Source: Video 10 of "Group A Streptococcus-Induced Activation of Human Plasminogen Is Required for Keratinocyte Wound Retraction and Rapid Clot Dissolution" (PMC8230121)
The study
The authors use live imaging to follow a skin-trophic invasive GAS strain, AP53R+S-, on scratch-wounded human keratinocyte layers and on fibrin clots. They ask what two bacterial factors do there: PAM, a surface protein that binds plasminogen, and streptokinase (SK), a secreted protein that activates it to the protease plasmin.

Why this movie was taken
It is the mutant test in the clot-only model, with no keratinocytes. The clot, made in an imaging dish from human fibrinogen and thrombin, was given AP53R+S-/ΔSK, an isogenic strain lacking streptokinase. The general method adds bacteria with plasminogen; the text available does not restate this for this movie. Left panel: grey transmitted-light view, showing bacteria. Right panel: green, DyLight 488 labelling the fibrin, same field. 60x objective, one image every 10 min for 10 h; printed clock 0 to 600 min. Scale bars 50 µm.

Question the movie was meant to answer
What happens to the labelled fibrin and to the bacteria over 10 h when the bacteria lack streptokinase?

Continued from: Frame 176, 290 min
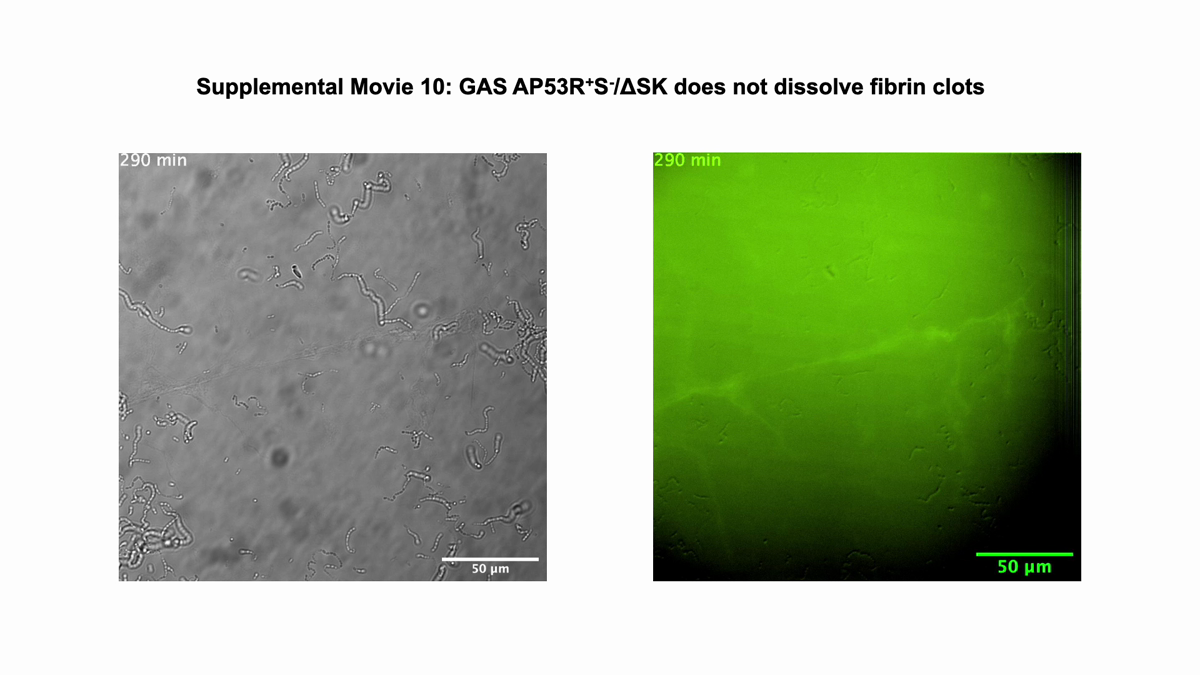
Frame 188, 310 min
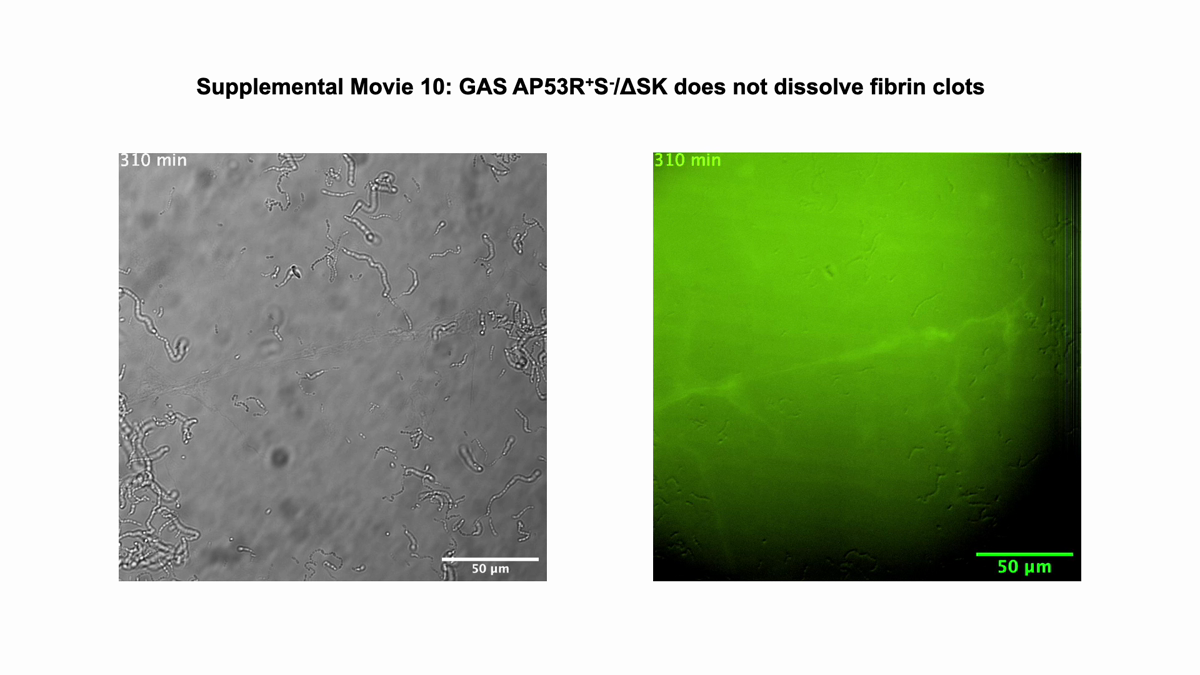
The fibrin mesh remains unlysed at 310 min, just past halfway: the ridge and its branches keep their courses and contrast, and the oldest silhouettes do not spread. The straight chain beside the zigzag chain has bent or been replaced by a shorter curved one, and its thin shadow fades without leaving a visible gap. Bacterial cover is now roughly what the parent strain had when its clot dissolved in the paper's matching movie, so a simple shortage of bacteria no longer explains the intact mesh; a missing activator does.

The GAS now build their largest aggregate at lower left. The tangle gains a little by 300 min, then by 310 min thick branches reach well up the left edge. That second step is too fast for division alone, so long chains probably drifted in and caught on it, while slower growth supplies the material. The corner itself is too dim to test for lysis, but the fine fibrin strand along the aggregate's inner side is unbroken. Elsewhere chains mostly flex: the left-edge chain curls into a hook at its free end, and the zigzag chain relaxes its sharp corner, suggesting they are only loosely held by the clot.

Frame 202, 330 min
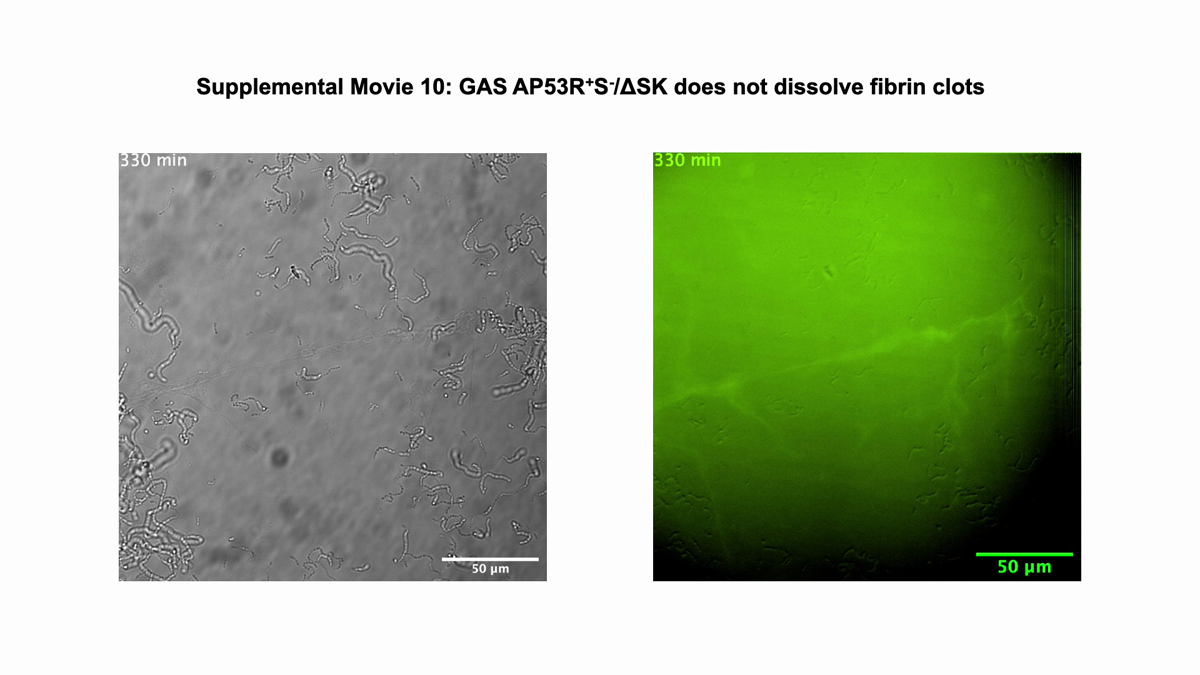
The fibrin mesh remains unlysed at 330 min, and a brief visitor tests one of its thin side branches. A clump of GAS sits over the branch descending from the right part of the ridge at 320 min and has gone by 330 min, leaving the branch continuous and, if anything, clearer, probably from focus. It may have floated above the fibres, so the undiminished ridge remains the stronger evidence that any bound plasminogen stays inactive.

The GAS are binding one another only loosely. The branches that reached up the left edge have partly loosened or rearranged, so the jump at 310 min was at least partly reversible and more like transient entanglement than growth. The left-edge chain first draws back and then extends beyond its earlier hook, while the zigzag chain thickens into an arch as it leaves focus. At lower right the settled chains lengthen, fold and branch out from where they already lay, so division in place is a main source of the denser patch, with some newcomers added. The settled chain below the left part of the ridge likewise folds back on itself as it grows.

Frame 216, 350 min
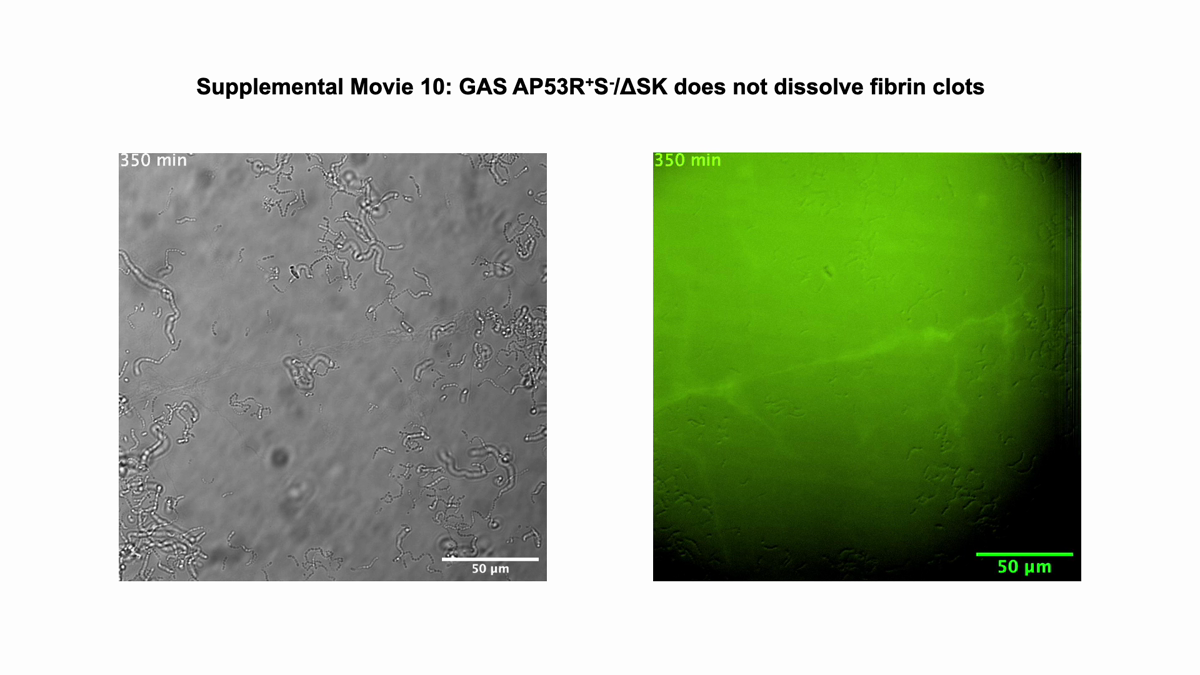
The fibrin mesh remains unlysed at 350 min, even with a large new aggregate of GAS beside the middle of the ridge. There, a looped chain with a trailing end replaces or joins a small chain by 340 min, then folds into a compact coil by 350 min. The ridge next to it stays continuous, and the coil casts little clear shadow on the fibrin, so it probably lies mostly above the mesh and tests lysis only weakly. The growing chain below the left part of the ridge is better evidence: living cells have lain against that fibrin for hours, and the signal there has not dropped relative to the fibrin beside it. Contact without streptokinase still does not yield effective plasmin.

The GAS keep linking and refolding. The arched chain above the ridge thins back into focus by 340 min, and chains from the upper clump meet it by 350 min, forming a nearly continuous tangle. At lower right, separate long chains give way to an angular, then broadly curved assembly, too fast for division alone. The left-edge chain retracts again, supporting loose attachment.

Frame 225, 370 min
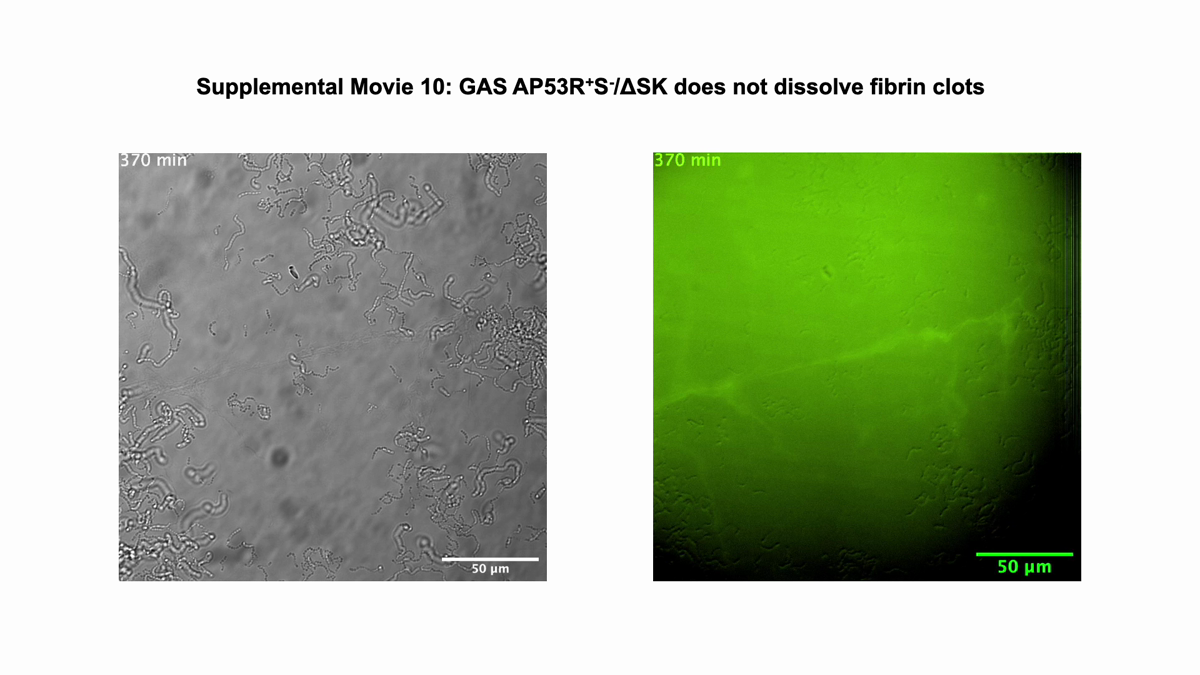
The fibrin mesh remains unlysed at 370 min, and the coil that gathered beside the middle of the ridge has now largely left. It fades to a blurred remnant by 360 min and gives way to a small chain by 370 min, exposing no notch. The ridge and its descending branch also persist, so contact without streptokinase still yields no detectable fibrinolysis.

The GAS now look like two populations. Thin chains in the fibrin plane, including the dense patch at lower right, keep their positions and add new loops; the folded chain below the left part of the ridge does the same, so these settled cells are dividing. Their silhouettes have paired bright and dark edges, as expected from refraction, and do not merge into cleared areas. Thicker, defocused chains move much more: one near the top swings outward by 360 min and bends into an arch by 370 min, while the lower-right curved assembly breaks up and new thick chains join at lower left. The first group is probably held by fibrin; the second probably hangs loosely in the fluid above.

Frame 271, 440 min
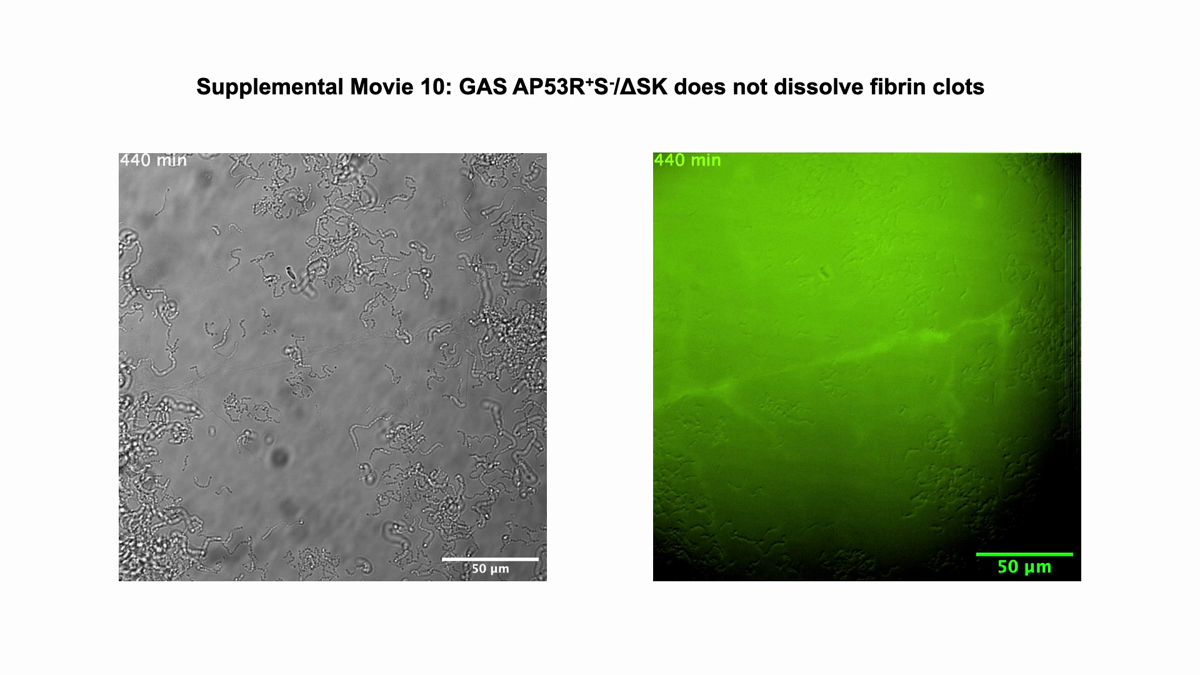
The fibrin mesh remains unlysed at 440 min, beside bacteria that have grown into microcolonies. Below the left part of the ridge, the folded chain descended from the one that settled there by 20 min adds loop after loop and fills in to a compact microcolony without changing place. The lower-right patch doubles or more, and patches near the bottom edge also thicken. Such gradual expansion around fixed chains fits division without separation. The arched chain present from the start beside the lower-right patch still has not lengthened, so growing and non-growing GAS lie close together. Silhouettes multiply with the chains but do not merge into a clearing, and the fine branch beside the first microcolony persists. At lower left, part of the fine strand becomes hard to follow by 400 min where chains crowd over it; that may be shading, so it is not clear evidence of lysis.

The loosely held chains behave differently. The thick tangle near the top reshapes and shifts by 390 min, then gives way to thinner chains, while mid-field clumps at 380 min are gone by 390 min. The lower-left aggregate thickens and extends up the edge, probably through both capture and growth.

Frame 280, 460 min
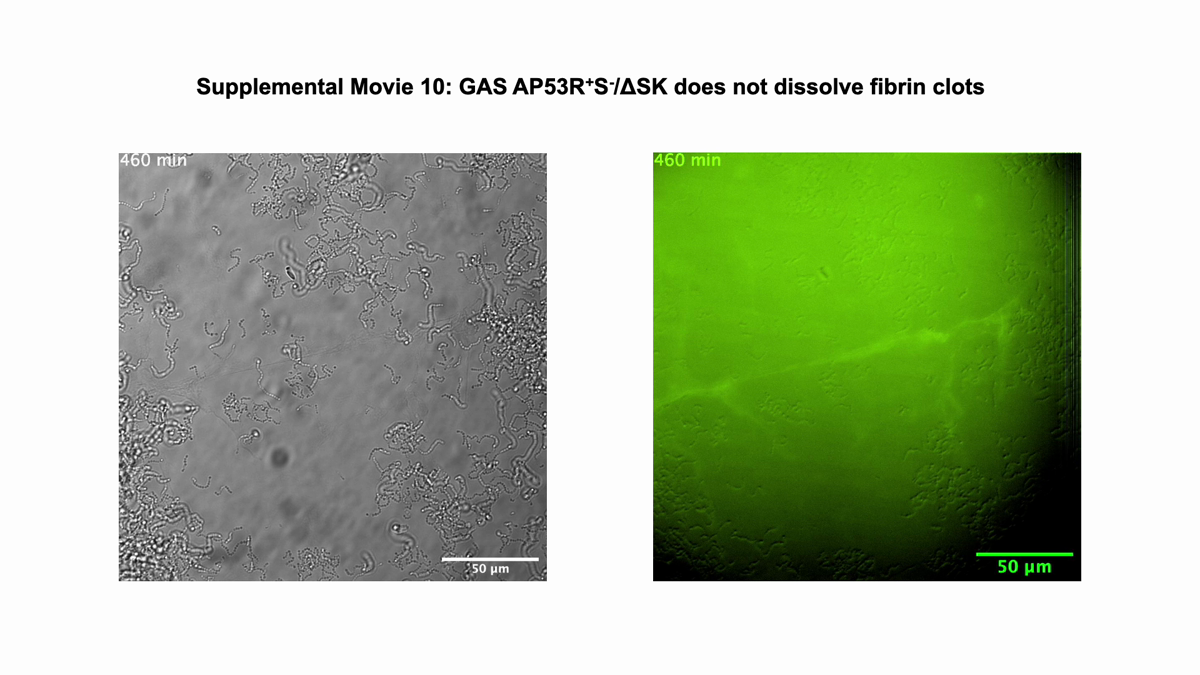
The fibrin mesh remains unlysed at 460 min, including where a long GAS chain briefly crosses its ridge. By 450 min the chain hangs from the upper tangle across the bright middle of the ridge, and by 460 min it has gone, leaving the ridge and its descending branch continuous. It probably floated over the mesh, so the settled chains test lysis better. Above the ridge, where the fibrin is brightly labelled, these now cast a wider patch of fine silhouettes, still without a cleared area. More bacteria in close contact thus still produce no detectable fibrinolysis, as expected if captured plasminogen lacks an activator.

The microcolony below the left part of the ridge stays compact and in place, without clear further growth over 20 min. Looser chains keep exchanging: a bent one beside the lower-right patch leaves by 450 min, and a thick one extends above the mid-field by 460 min, too fast for division alone.

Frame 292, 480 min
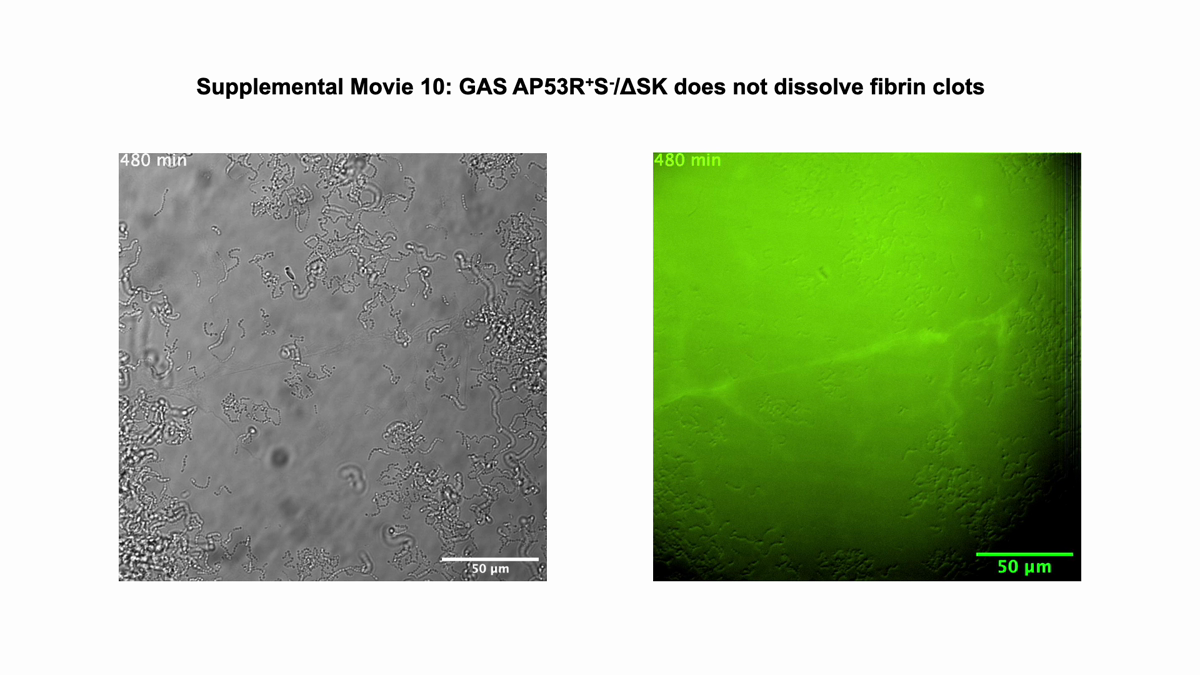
The fibrin mesh remains unlysed at 480 min wherever it can be followed. The ridge and its descending branch are continuous, and the crowded silhouettes at lower right still show fibrin signal between them rather than merging into a clearing. At lower left only the uncrowded upper part of the fine strand is still clear; the stretch beneath the aggregate is largely masked by bacteria and cannot be judged. Eight hours of contact, including beside microcolonies that have grown in place, has therefore not produced detectable plasmin activity, as expected if captured plasminogen lacks its activator.

The settled GAS change little. The microcolony below the left part of the ridge keeps its place, and short chains show slightly more clearly beside it and at the margin of the lower-right patch, perhaps from slow division or better focus. Loosely held chains still turn over faster: the thick one above the mid-field has gone by 470 min without leaving a gap in the fibrin, and by 480 min blurred chains appear near the left edge and beside the lower-right patch, probably drifting above the mesh.

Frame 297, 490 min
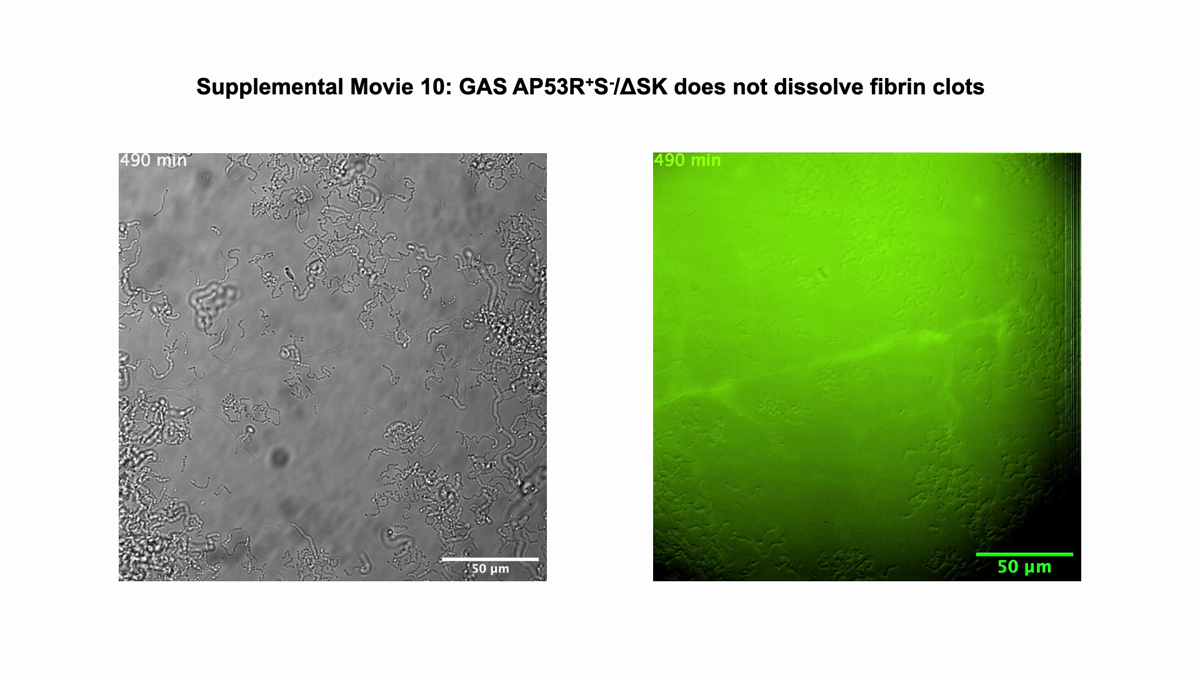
The fibrin mesh remains unlysed at 490 min. The ridge, its descending branch and the open upper part of the fine lower-left strand keep their courses, and fibrin signal persists between the crowded silhouettes at lower right. The settled GAS, including the microcolony below the left part of the ridge, hold their places without clear further growth, so dense, lasting contact still yields no detectable plasmin activity. The whole fibrin view has brightened since about 460 min by a similar amount in bright and dim regions, which fits a changed background level, not more fibrin.

Loosely held GAS are again what changes. A folded aggregate of thick chains, roughly 25 µm across, appears above the left part of the ridge within one interval, far too fast for division. It probably drifted in already assembled, and may include the blurred chain that has gone from near the left edge. It casts no clear silhouette on the fibrin, so it likely floats above the mesh and does not yet test lysis. The blurred chain beside the lower-right patch has also left, exposing no gap, which supports my reading that it was drifting.

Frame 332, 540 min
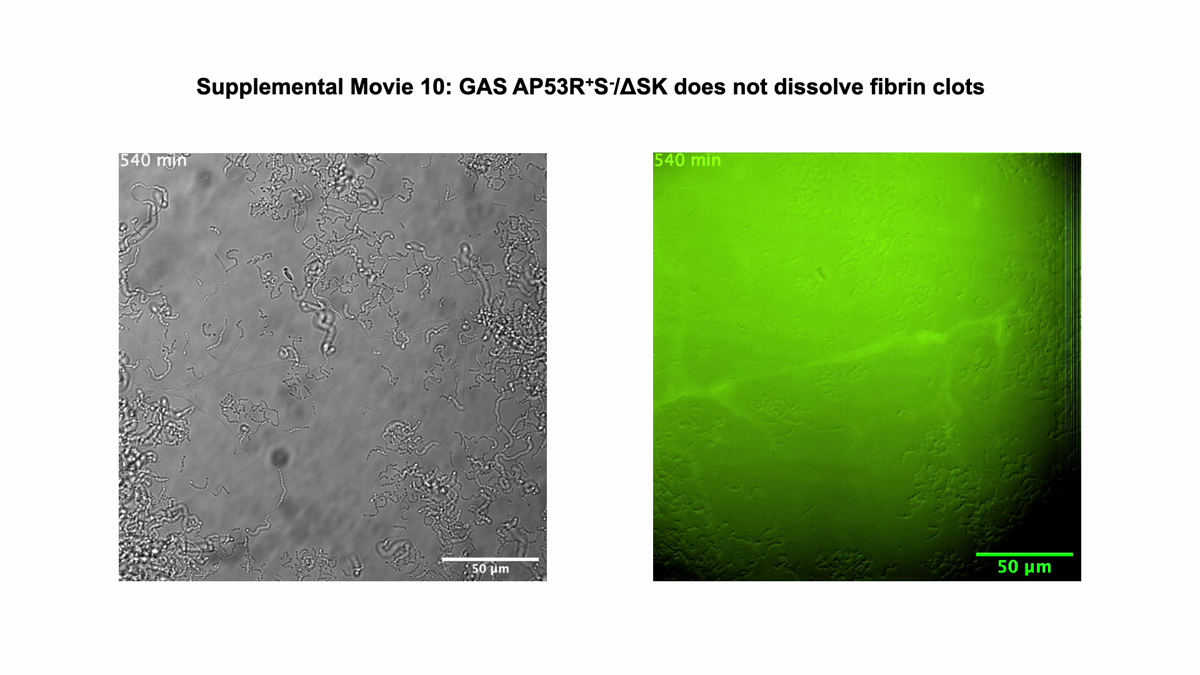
The fibrin mesh remains unlysed at nine hours. The ridge and its branches hold their courses, and the crowded silhouettes at lower right still have labelled fibrin between them. The folded aggregate above the left part of the ridge is gone by 500 min and leaves no gap, which supports my reading that it floated above the mesh. The microcolony below the ridge stays in place without clear expansion, so close, lasting contact without streptokinase still yields no detectable plasmin activity.

Loosely held GAS now show that some catches last. By 500 min a thick, folded chain hangs from the upper tangle toward the ridge, and it is still there at 540 min; another settles at the upper left edge by 510 min and also stays, though it changes shape. Either may be part of the departed aggregate. A long, thin chain, roughly 60 µm, appears in the lower mid-field by 500 min, lies against the lower-left aggregate by 510 min and then keeps that position to 540 min. It turns up fully formed within one interval, so it was probably captured from the fluid, not grown from the aggregate.

